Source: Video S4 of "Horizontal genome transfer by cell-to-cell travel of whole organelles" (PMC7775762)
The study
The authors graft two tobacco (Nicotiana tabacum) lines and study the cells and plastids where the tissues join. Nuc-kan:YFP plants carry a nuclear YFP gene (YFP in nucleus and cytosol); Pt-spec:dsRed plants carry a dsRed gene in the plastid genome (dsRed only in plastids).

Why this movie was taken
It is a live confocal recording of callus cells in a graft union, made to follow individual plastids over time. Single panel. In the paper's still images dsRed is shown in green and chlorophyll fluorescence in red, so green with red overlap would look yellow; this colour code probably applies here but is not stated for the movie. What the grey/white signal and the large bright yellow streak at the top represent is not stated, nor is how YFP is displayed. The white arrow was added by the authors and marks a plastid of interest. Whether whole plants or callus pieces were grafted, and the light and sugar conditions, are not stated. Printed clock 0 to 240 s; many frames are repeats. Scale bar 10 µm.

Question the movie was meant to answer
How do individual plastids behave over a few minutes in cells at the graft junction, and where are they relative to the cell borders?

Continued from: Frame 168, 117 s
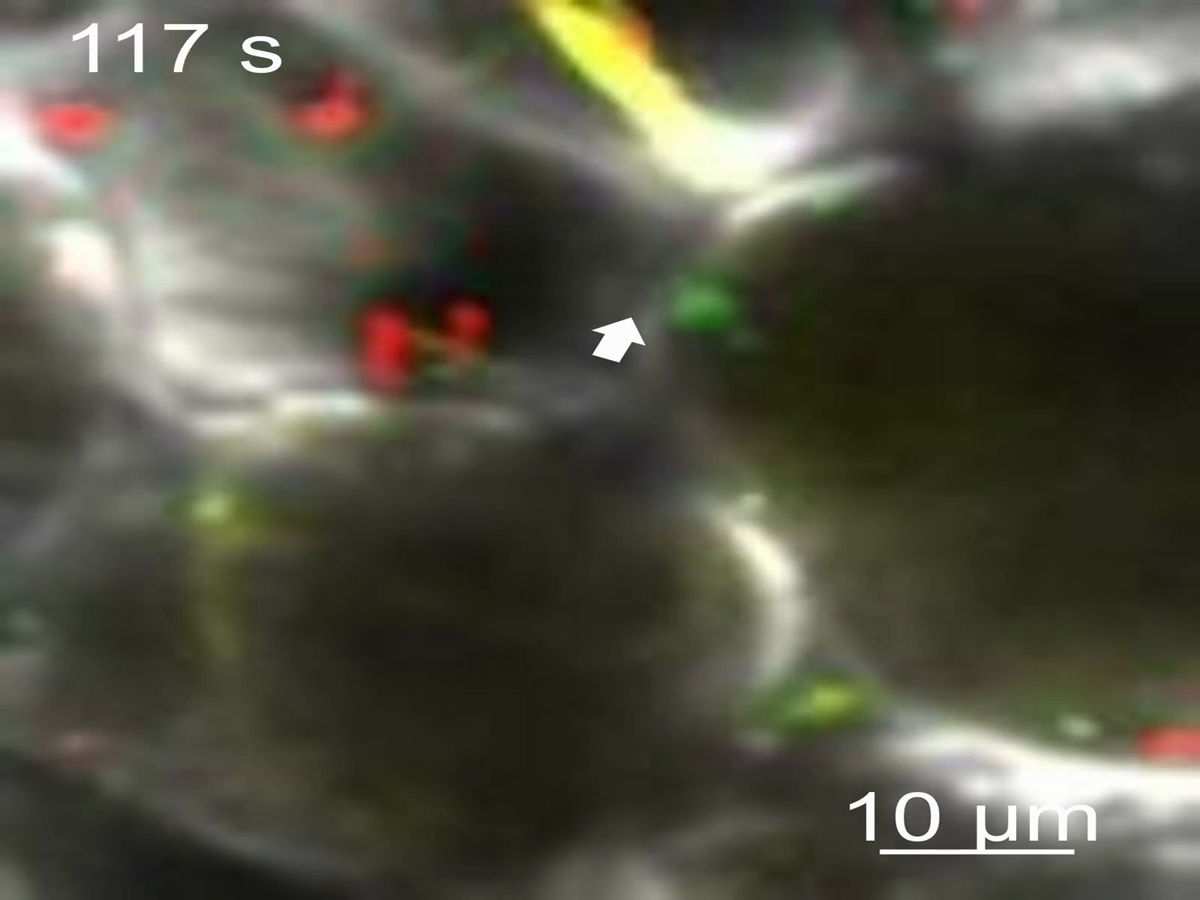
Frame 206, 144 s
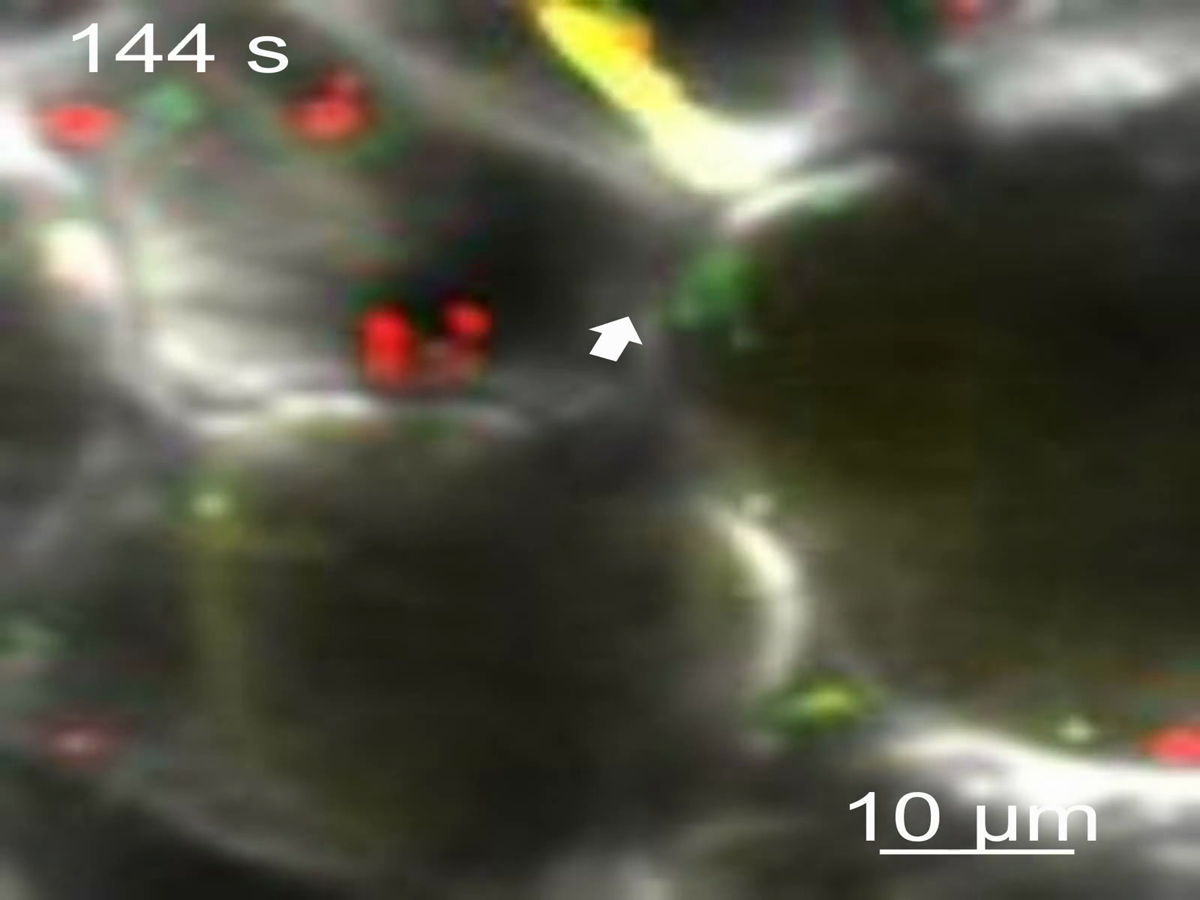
The arrowed plastid first spreads to the border and then pulls back toward the corner. At 120 s its dsRed broadens to nearly 5 µm, with its edge on the border with the upper cell, and at 129 s a bright foot touches the border while a second lobe lies toward the corner. From 126 s the body is stretched upward, and between 120 and 144 s its centre returns about 2 µm toward the corner, undoing in half a minute much of the slow creep of the previous two minutes. Such a fast return after slow creep fits an elastic plastid released from a pull at the border end, or drawn from the corner end, though tilting could contribute. By 144 s the body is slanted, brightest near the corner, with a dim tip still beside the border. No dsRed clearly crosses it. The speck on the plastid's large-cell side persists.

In the upper cell, a dsRed-like body about 2 µm across, faint at 138 s and clear at 144 s, appears between two chlorophyll-bearing plastids far from the arrowed one. It probably moved into focus; its route is unseen, and it could lie in an overlapping cell. If it lies in this cell, my assignment to the nuclear-YFP partner becomes less secure, or the cell holds dsRed plastids of foreign origin. The slanted link between the paired lobes gives way to a low chlorophyll patch at 144 s.

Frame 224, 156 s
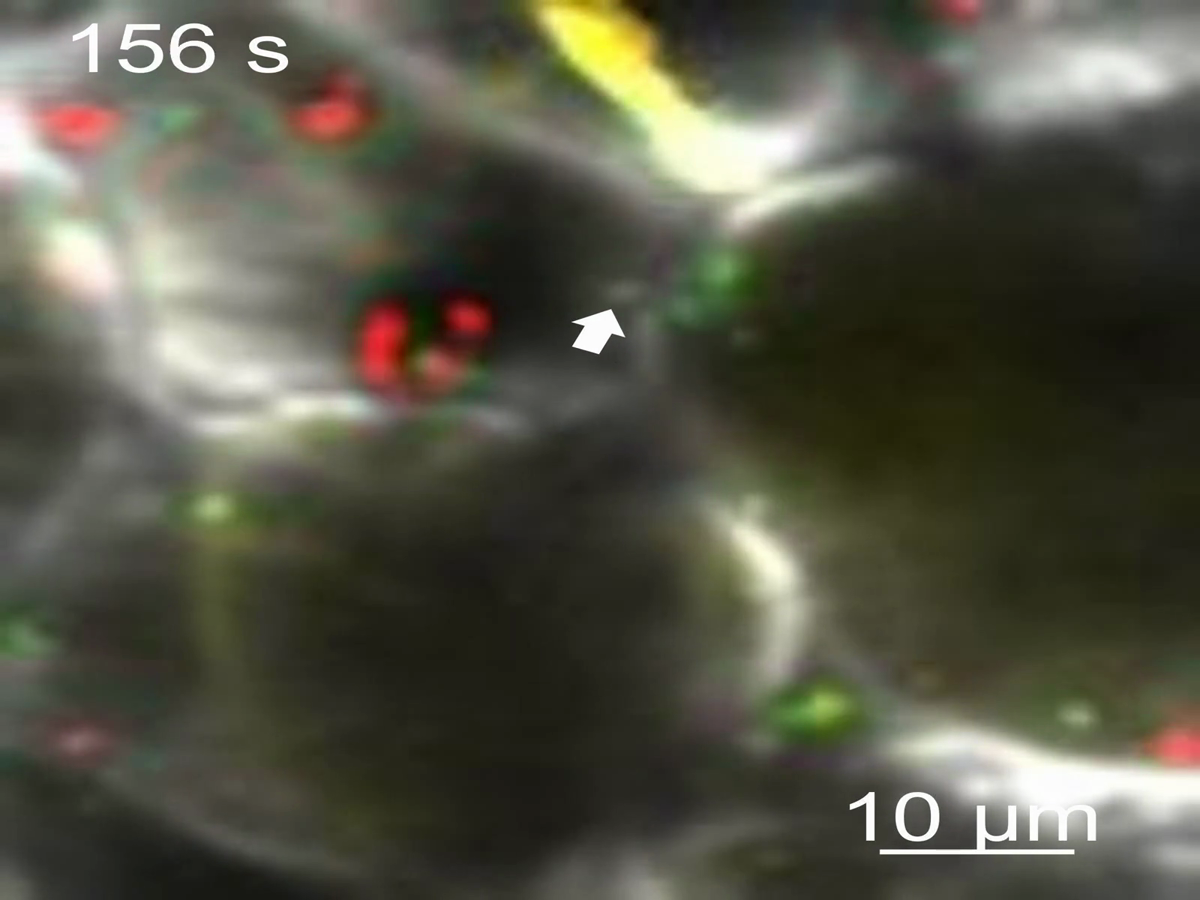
A small dsRed-like body has appeared on the upper cell's side of the border, the first sign in this recording that material from the tagged plastid might have crossed. It is absent through 150 s, appears at 153 s as a speck 1 to 1.5 µm across, about 2 to 3 µm from the main dsRed body followed so far, and is about half as bright and greyer by 156 s. The authors' arrow, which has been stepping toward the upper cell since early on, now points at it, so they apparently treat it as the plastid of interest. Meanwhile the original plastid narrows at 147 to 150 s, then resolves into a bright spot near the corner and a dimmer foot that still reaches the border.

Whole plastid genomes are known to cross graft junctions between tobacco species (reviewed in PMC4269114), and a small plastid or fragment could pass if the wall had an opening far wider than ordinary plasmodesmata. Here no strand or passage is visible, so a body already in the upper cell drifting into focus, or a slanted wall overlapping in depth, remains possible. Between the paired lobes, the mixed-signal body is compact again.

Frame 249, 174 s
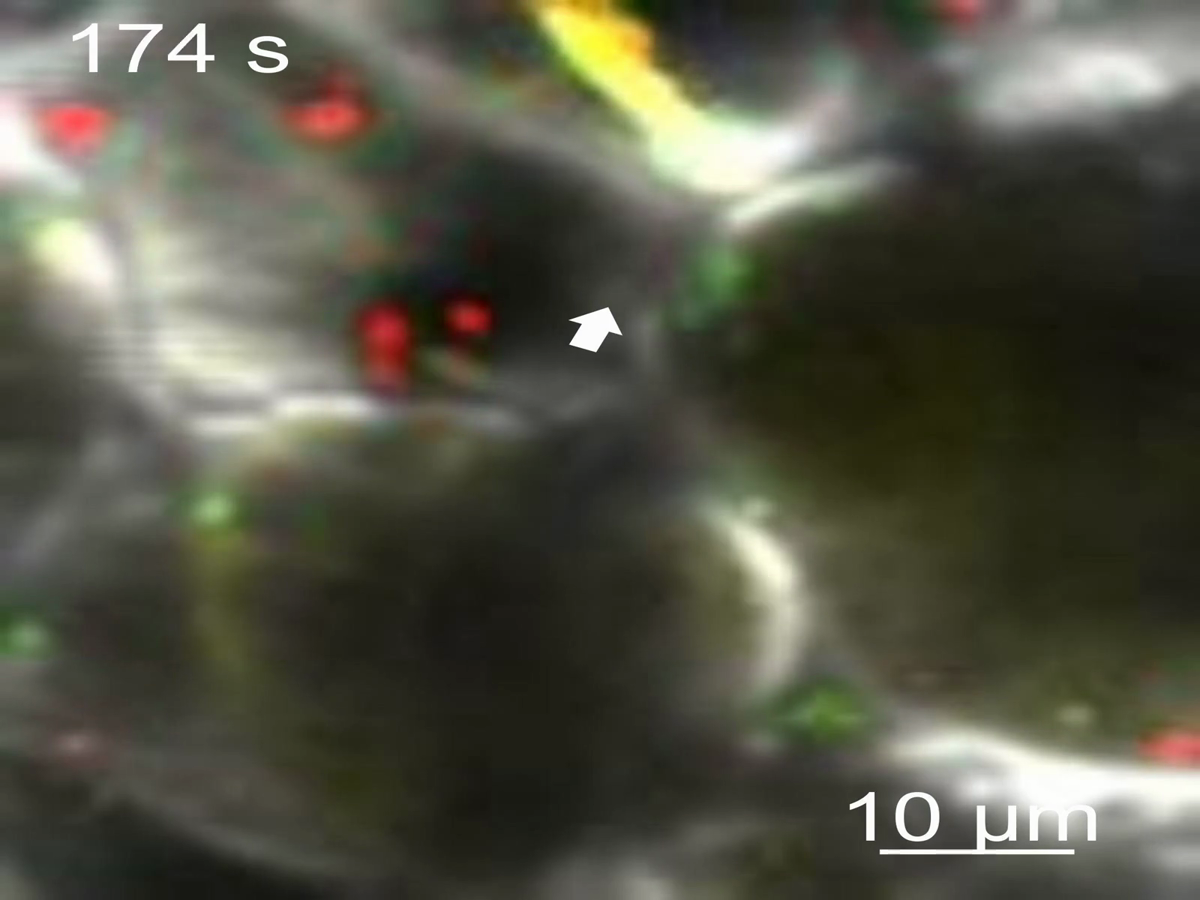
The small body on the upper cell's side of the border does not establish itself there: at less than half its first brightness it flickers near the arrow through about 168 s, and by 174 s it cannot be distinguished from background. It is never seen travelling deeper into the upper cell, so leaving the focal plane is the simplest reading, though slipping back or bleaching cannot be excluded. This weakens the case for a completed crossing that I raised at 156 s without ruling out a brief passage out of view.

The original dsRed plastid stays on the large cell's side. Its main body, about 3.5 to 4 µm long, now holds near the corner, while a dim foot reaches down to the border at 159 to 162 s and again at 168 to 174 s. The same plastid has therefore touched one stretch of border repeatedly since 120 s, which fits a tethered organelle being pulled at one end.

Between the paired chlorophyll-bearing lobes, the compact mixed-signal body thins to a slanted strip, consistent with a flexible plastid or extension turning in depth. The separate dsRed-like body far from the border fades by about 162 s, so it too was a brief visitor to the focal plane.

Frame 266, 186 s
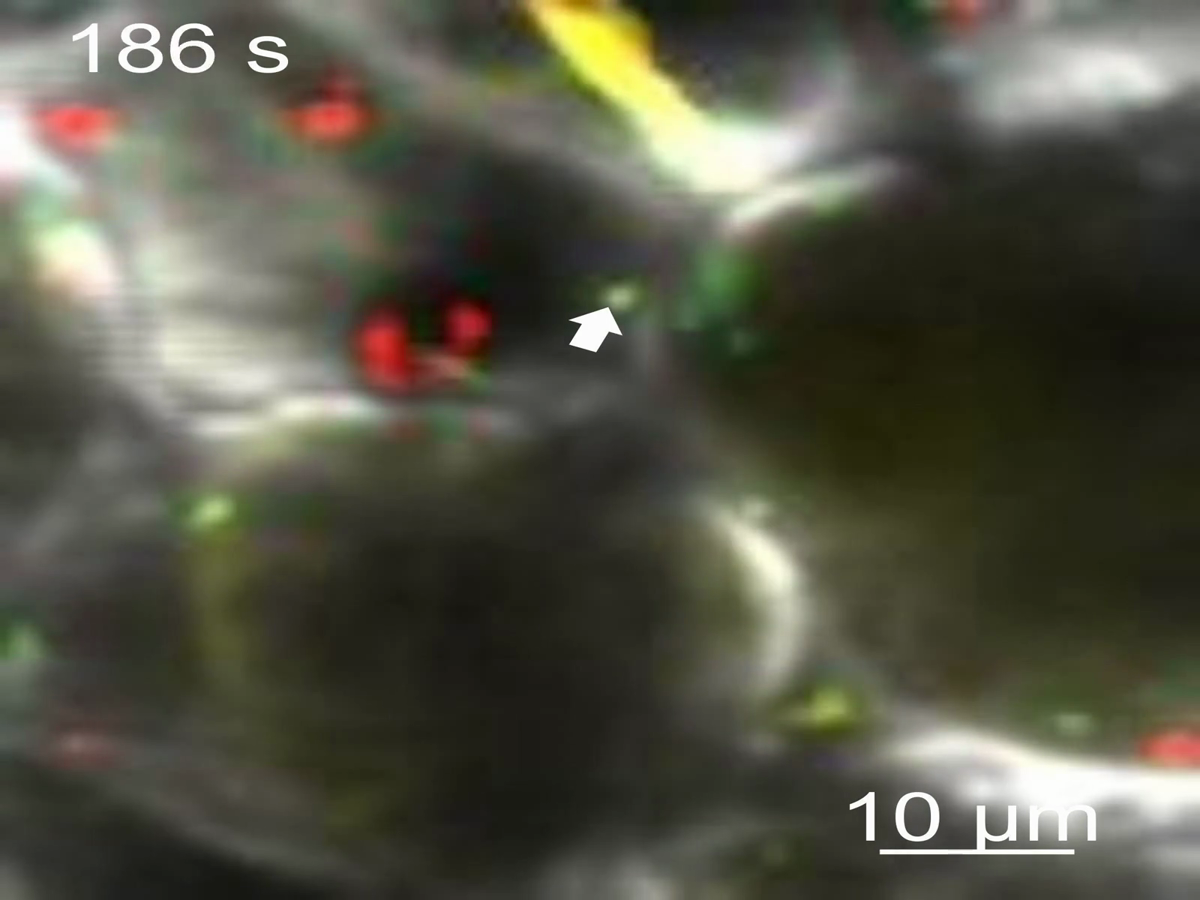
The small body on the upper cell's side of the border is back, so its disappearance by 174 s was not permanent bleaching; it probably left the focal plane or returned with fresh material from next door. It is barely distinguishable through 180 s, regains its first brightness at 183 s, and by 186 s is brighter still, a body about 1 to 1.5 µm across within half a micrometre of where it was seen at 153 s. Its mixed signal could be dsRed overlapping chlorophyll or the unexplained grey signal.

At 183 s the original dsRed plastid also pushes a dim lower projection to the border, its tip at the end of the pale strip of wall that is resolved here and about a micrometre short of the speck. Appearance opposite a projecting plastid, twice in one place, revives the idea of passage through a local wall opening, but the wall may simply run out of focus there. No continuous strand is visible, and a resident body bobbing in depth remains possible.

Between the paired lobes, the slanted strip briefly joins a chlorophyll-bearing U at 180 s, again consistent with flexible, overlapping plastids.

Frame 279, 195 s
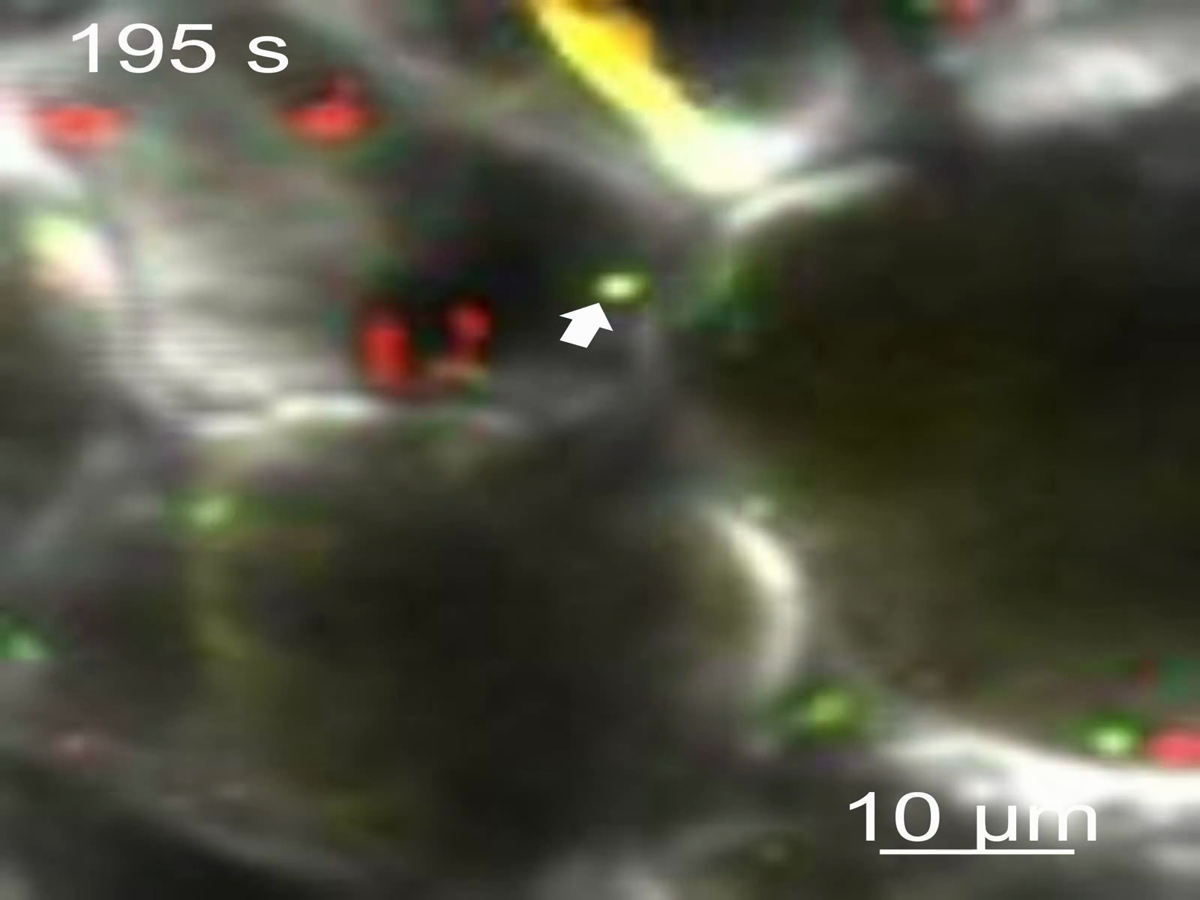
The small body on the upper cell's side of the border is now a clear, compact organelle rather than a flickering speck. Its signal rises sharply between 186 and 189 s, then persists through 195 s in a body about 2 µm long and 1 µm thick. It shifts by only about half a micrometre or less and does not travel deeper into the upper cell. Its mixed signal would fit a small plastid with dsRed and some chlorophyll, though the unexplained grey channel may contribute.

Over the same interval, the original dsRed plastid flickers in shape, narrow at 189 and 195 s and fuller at 192 s, but it loses no dsRed overall: its signal stays near the level it has held since about 120 s. The brightening across the border is therefore not matched by a loss on this side, as would be expected if a sizeable part of this plastid had just moved over. A transfer that happened earlier or out of focus, or a resident plastid rising into the focal plane, fits better. Another dsRed-bearing body on the large cell's lower edge also brightens from about 192 s, so plastids entering the focal plane remain a real alternative. A gap of roughly 2 µm remains with no visible strand.

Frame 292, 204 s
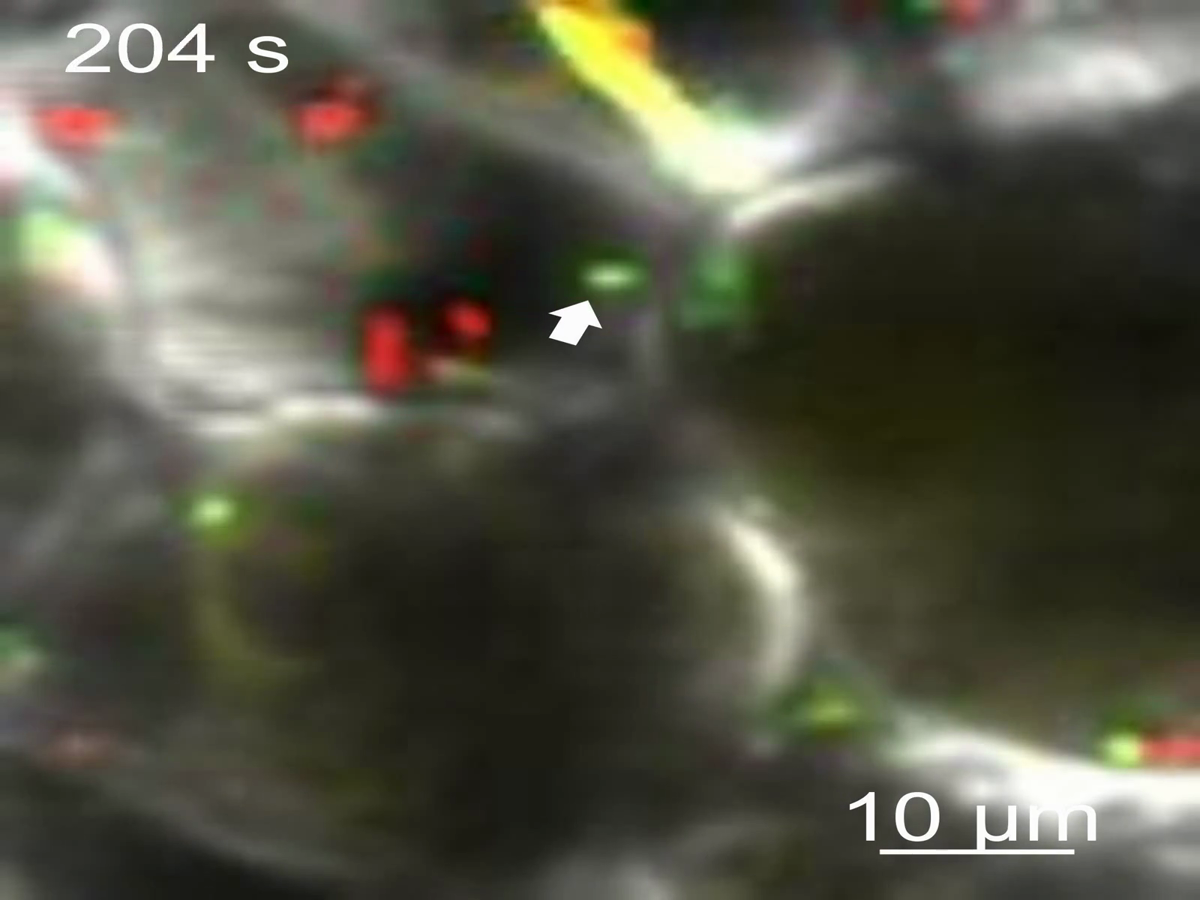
The small body on the upper cell's side of the border holds its place as a separate organelle while its make-up in view changes. It stays about 2 µm long, reaching a little over 2 µm by 204 s, and its centre moves less than half a micrometre, within the wobble it has shown since it became clear. At 201 to 204 s its signal becomes less mixed and more dsRed-like, which fits a tagged plastid whose chlorophyll-bearing part is turning out of focus. A plastid held in thin cytoplasm and rocking in place would look like this; nothing yet shows it being carried inward.

The original plastid keeps its dsRed and only changes outline, slimmer at 201 s and about 4 µm across at 204 s with a square lower edge at the border. Two tagged bodies now flank the border at once, about 2 µm apart with no visible strand. That would fit a small plastid or fragment having crossed, but also two plastids that were always in different cells, since the passage itself remains unseen.

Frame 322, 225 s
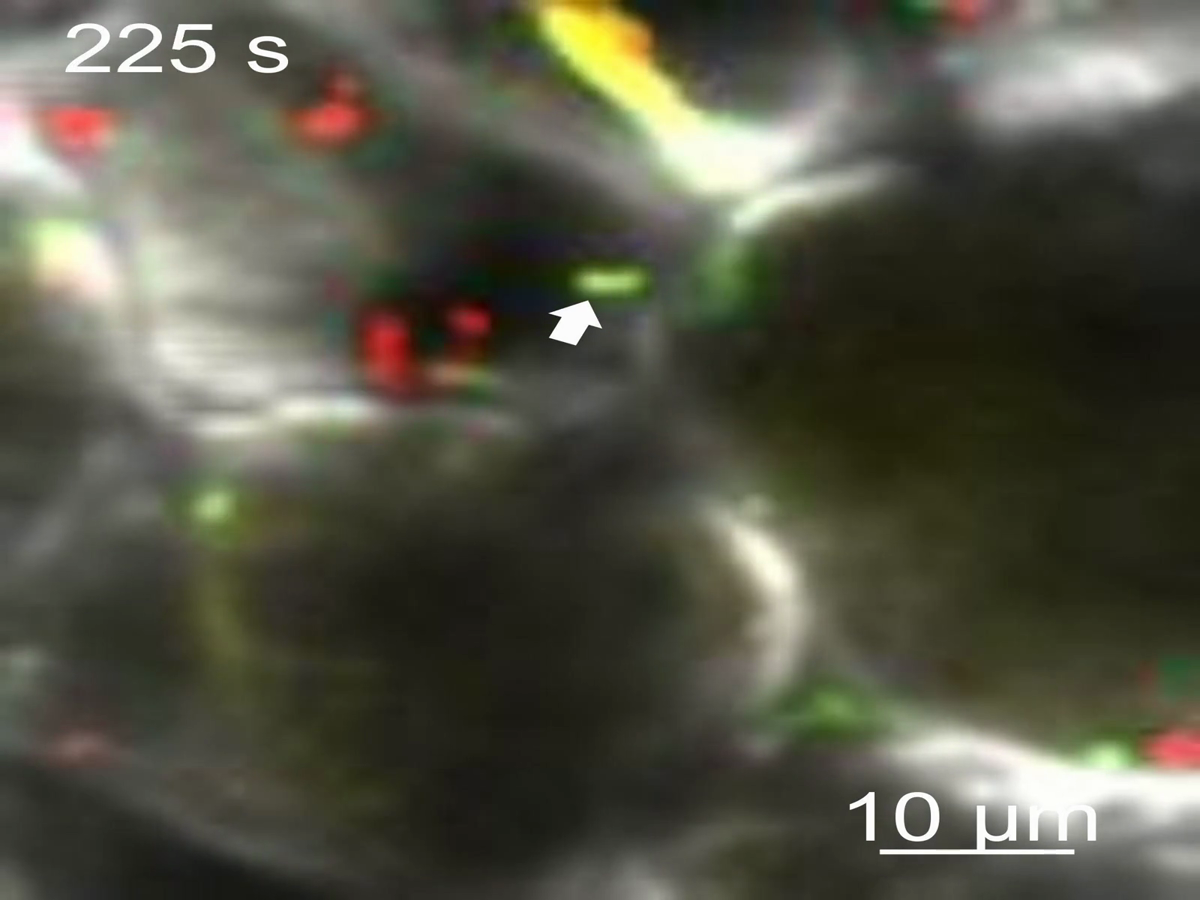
The small body in the upper cell now looks more like a complete small plastid than a passing speck, because it lengthens and then keeps its new form. By 210 s it has grown from a little over 2 µm to about 3 µm, and it holds as a rod about 1 µm thick through 225 s. The end nearest the border stays put while the inner end reaches almost 1 µm farther into the upper cell, so the plastid extends inward without letting go of its place by the wall. Its signal becomes more mixed from 207 s and stays so to 219 s, which fits chlorophyll-bearing membranes coming into focus within a dsRed-tagged plastid. The rod is probably a lens-shaped plastid turned edge-on, or one stretched by the cytoskeleton.

The original plastid alternates between slimmer and fuller outlines, with a dim lower extension toward the border through 219 s, while its dsRed stays steady. The lengthening rod is thus not being fed visibly from it. The two remain separate, about 2 to 3 µm apart with no visible strand. This persistence supports a tagged plastid lying beyond the border, but does not show how it got there; a cell overlapping in depth remains possible.

